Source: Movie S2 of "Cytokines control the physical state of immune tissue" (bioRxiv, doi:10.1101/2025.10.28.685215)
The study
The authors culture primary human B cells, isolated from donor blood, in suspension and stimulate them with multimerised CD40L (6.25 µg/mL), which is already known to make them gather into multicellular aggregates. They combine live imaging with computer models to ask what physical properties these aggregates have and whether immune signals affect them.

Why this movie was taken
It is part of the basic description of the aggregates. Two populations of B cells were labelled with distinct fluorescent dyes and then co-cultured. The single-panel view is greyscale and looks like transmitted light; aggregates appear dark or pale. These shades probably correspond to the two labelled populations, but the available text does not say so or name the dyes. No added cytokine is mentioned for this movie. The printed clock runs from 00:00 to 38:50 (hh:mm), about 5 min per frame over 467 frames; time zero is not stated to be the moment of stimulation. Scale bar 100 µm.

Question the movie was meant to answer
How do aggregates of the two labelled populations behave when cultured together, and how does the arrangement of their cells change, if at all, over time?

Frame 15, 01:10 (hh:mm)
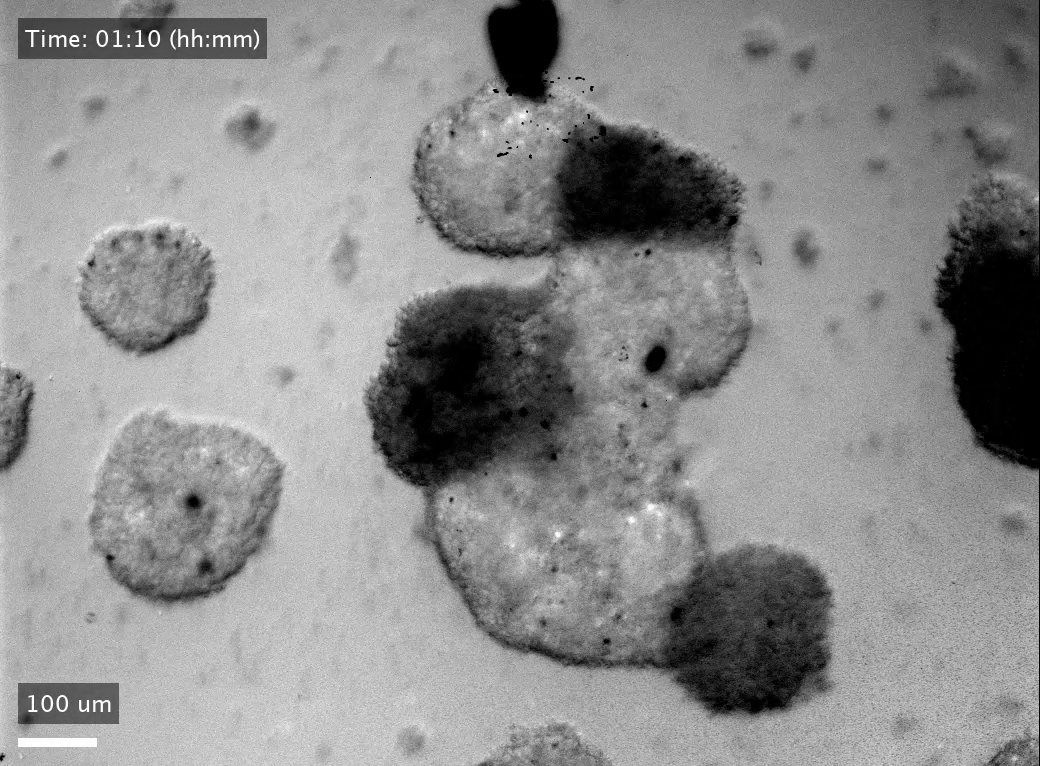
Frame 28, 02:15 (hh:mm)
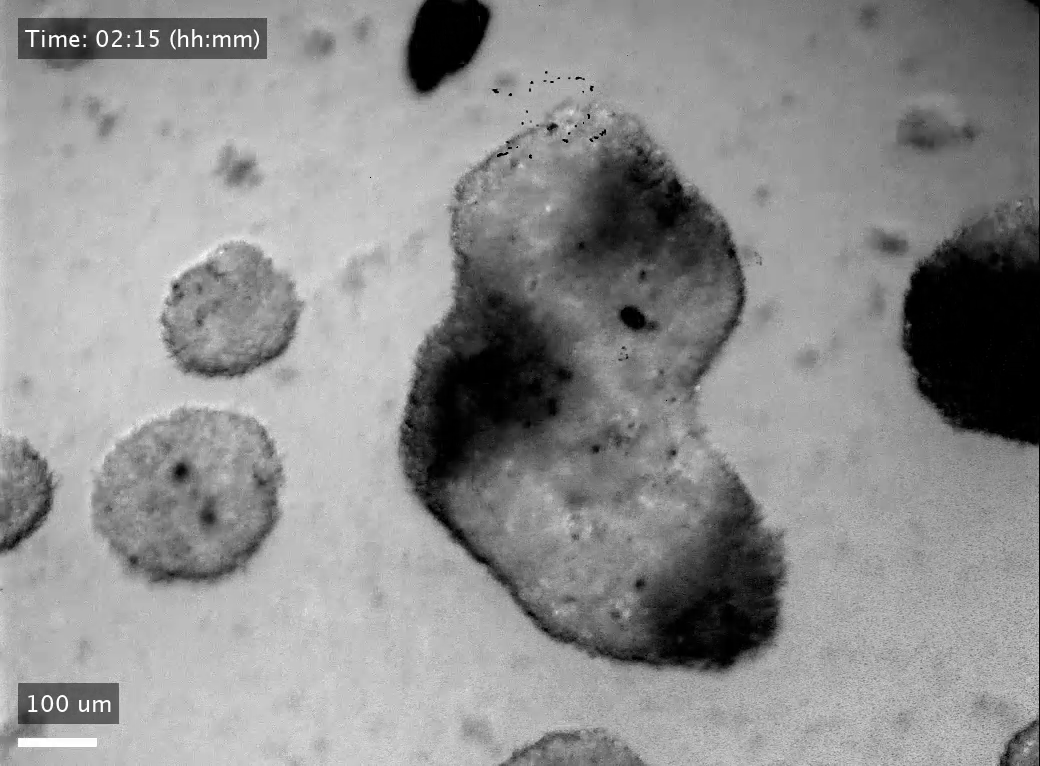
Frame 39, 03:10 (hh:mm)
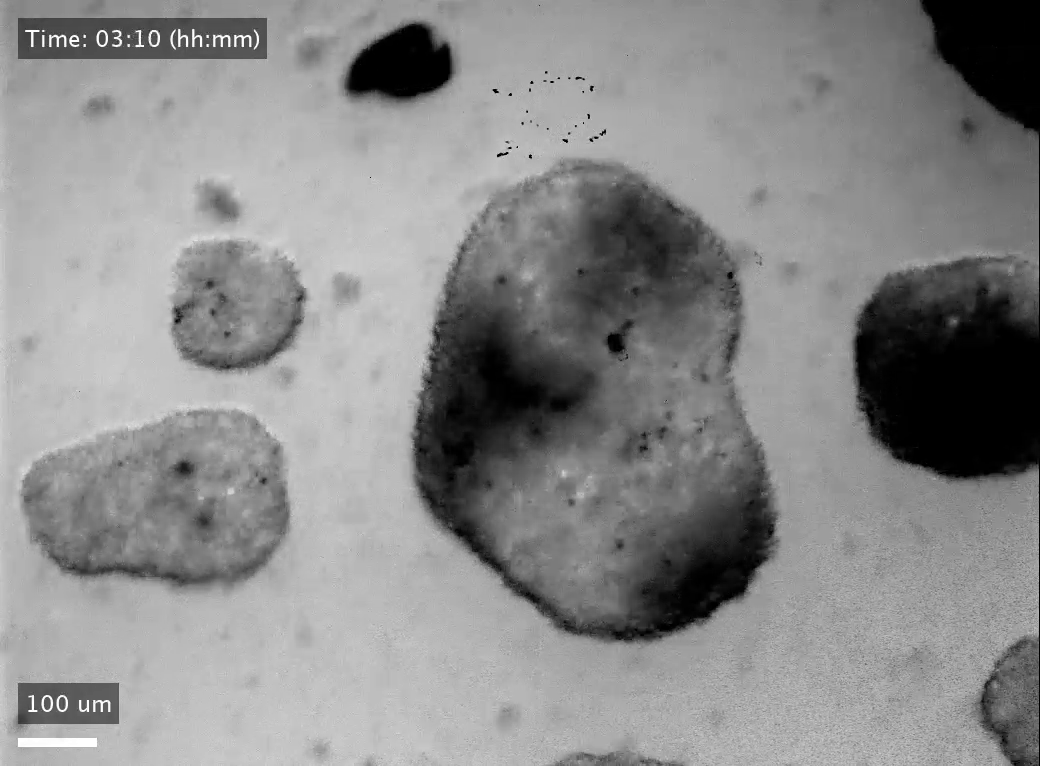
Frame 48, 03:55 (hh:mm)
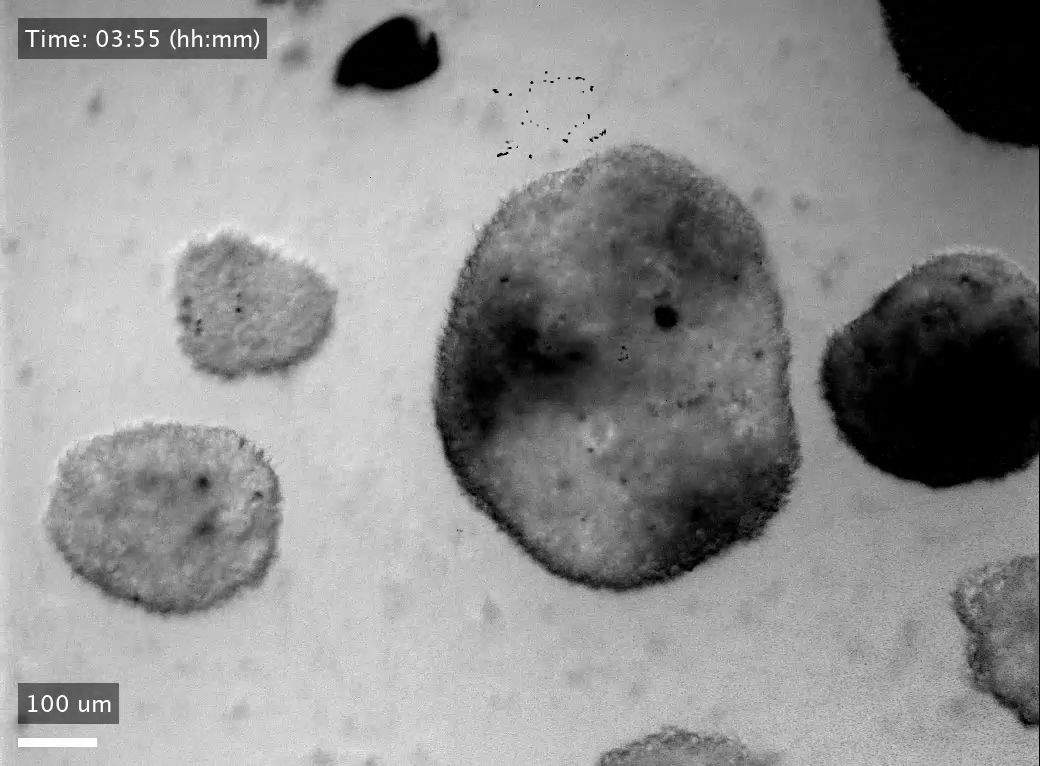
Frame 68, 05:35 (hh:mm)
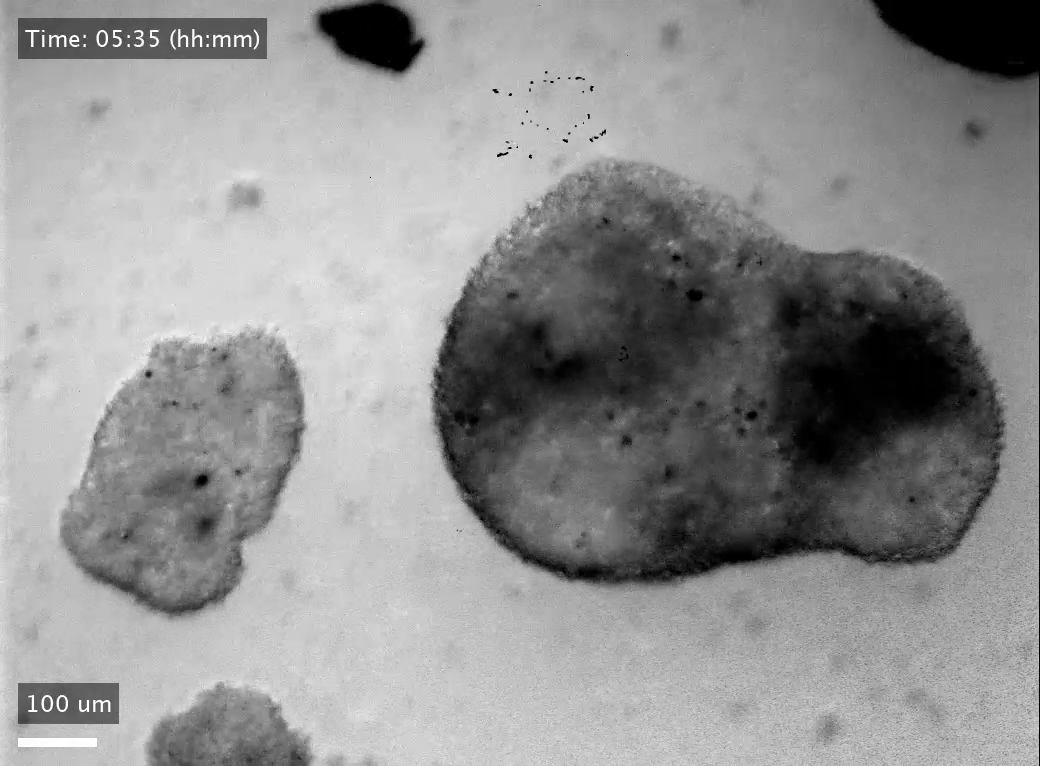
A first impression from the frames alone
Aggregates fuse and round well before their shade domains blend. Seen: necks and clefts fill within tens of minutes and the first chain is one smooth body by 03:55. Large single-shade domains are still recognisable then and at 05:35, and become mottled grey only by about 08:15–11:15. Known: in a simple viscous drop, outline relaxation depends on surface tension, viscosity and size, whereas mixing depends on cell diffusion or active neighbour exchange. Inference: coalescence is mainly collective flow, and cell dispersal is a separate, slower process. CD40L signals could tune the two independently.

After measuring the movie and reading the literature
B-cell clumps round up before colours blend
In two of two merging events followed in one mass of stimulated human B cells, the outline became smooth and round within about three hours while patches of the two cell populations stayed recognisable for longer; the paper's own figures already show this, without comparing the two speeds.

Clumps of CD40L-stimulated human B cells merge in this movie, and the first reader noticed that the outline rounds long before the pale and dark patches blend. The pixels support that in two of two fusions, both in the same mass. In the first, circularity rose from 0.32 to 0.87 between 01:00 and 04:10 while coarse shade variation fell only from 0.60 to 0.38. Time constants are about 0.8-1.8 h for shape and 7.6 h for shade; in the second fusion, 0.9-2.2 h and 13 h. Between 30 and 37% of the first contrast goes during rounding, so the processes overlap rather than follow one another.

The deciding tests, cell tracks showing neighbour exchange and optical sections, cannot be run on this file. As a substitute I tracked fine texture with the broad shade removed. In the first chain, tracked points kept their shade (r = 0.87 from frame 28 to 51, 0.74 from frame 21) against 0.28 and 0.07 for simple drift. Reversed and rotated flows failed, but a smooth overall deformation recovered most of the effect. In later windows tracking beat drift only narrowly, and I did not track the second neck closure. Coherent flow during rounding is therefore supported in one of two fusions. That the remaining loss of contrast is cell exchange is inferred.

The late blending is less secure. From about 08:15 the body spreads by 23% while mean log-shade drops 25%, as flattening would produce, and the palest areas brighten slightly. Yet the same thickness measure is not conserved earlier, so it is weak. Pale clumps outside the mass also dim, 0.77 to 0.53. The SI describes grey overlays of brightfield and fluorescence, so shade is a poor measure of composition and I give no mixing rate.

The source paper holds most of this. It says aggregates fuse readily and intermix over several hours. Fig. 2E shows this very mass smooth but patchy at 225 min; Fig. 2D and 2F plot rounding and mixing separately. Fig. 3E shows one CD40L pair round yet half-and-half at 375 min. What I did not find is both clocks compared in one aggregate. That rounding can outrun mixing in a large viscous drop is ordinary physics, and labelled-pair fusion was used to study tissue fluidity in PMC3563668.

The claim that CD40L tunes the two independently is untested, because CD40L never varies. One IL-21 pair in Fig. 3E hints at a reversed order, but its curve starts already partly mixed. Overall: a real observation, a partly supported mechanism, an untested signalling claim, and little novelty.

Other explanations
1. Ordinary drop physics: in a body several hundred µm across, mixing time grows as R² and rounding as R, so rounding can outrun mixing without special biology. Compatible with the explanation; very likely (~85%). No size series was available to test it.
2. Late blending is mostly flattening and dye loss rather than mixing (~40%). For: area +23%, mean log-shade -25%, product -8% in frames 97-120; pale areas get slightly brighter, not darker (95th percentile 0.49 -> 0.52); outside pale clumps dim. Against: the 5-95% log-shade gap falls about 40% against ~25% expected from uniform thinning (from rounded percentiles). Weakness: area x log-shade is not conserved in other windows, so it is a poor thickness measure.
3. Persistent early domains are only thickness or depth overlap (~10%). Against: they begin as separate dark and pale aggregates and move with tracked texture. For: projection only, no sections.
4. Sorting by different adhesion (~5%). Against: contrast keeps falling and neither shade envelops the other by frame 120.
5. Illumination or stage steps (~2%). Against: background normalised; trend spans many frames.

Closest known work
Nearest opened: PMC3563668. F9 aggregates; fusion kinetics give viscosity and surface tension, and GFP-labelled/unlabelled F9 pairs show no envelopment in the 72 h control. Same: labelled-pair fusion treated as viscous drops. Differs: not lymphocytes; passages read give no mixing rate against rounding rate.
Others opened:
- PMC7387529: spheroid fusion departs from the drop model; no two-colour mixing clock in passages read.
- PMC6545789: simulation that forbids rearrangement at the labelled interface, so not evidence.
- PMC5595299: dye-stained spheroid fusion over 4 days; different question.
- PMC10483614: two-colour tumour clusters merge and round in matrix by directed migration.
PMC3808551 was not in the open collection. Listed only, not opened: PMC10403547, PMC9461702, PMC8596109.
No B-cell precedent in three searches; older two-colour fusion work is probably missed. Left as new: only measuring both clocks in the same B-cell mass (two fusions) and the texture-tracking test in one.

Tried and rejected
First segmentation took in a shadow below the mass and was replaced. A first contrast script returned nothing; rerun lighter. Correlation length of shade was uninformative (about 60-96 µm). Brightness-based optical flow was not used because it builds in the conclusion; shade-removed tracking was used with drift, affine, reversed and rotated nulls; the affine null recovered most of the effect. Area x log-shade as a thickness check failed conservation outside the late window. Cell diffusion was not estimated because projection, fading and thinning prevent it.

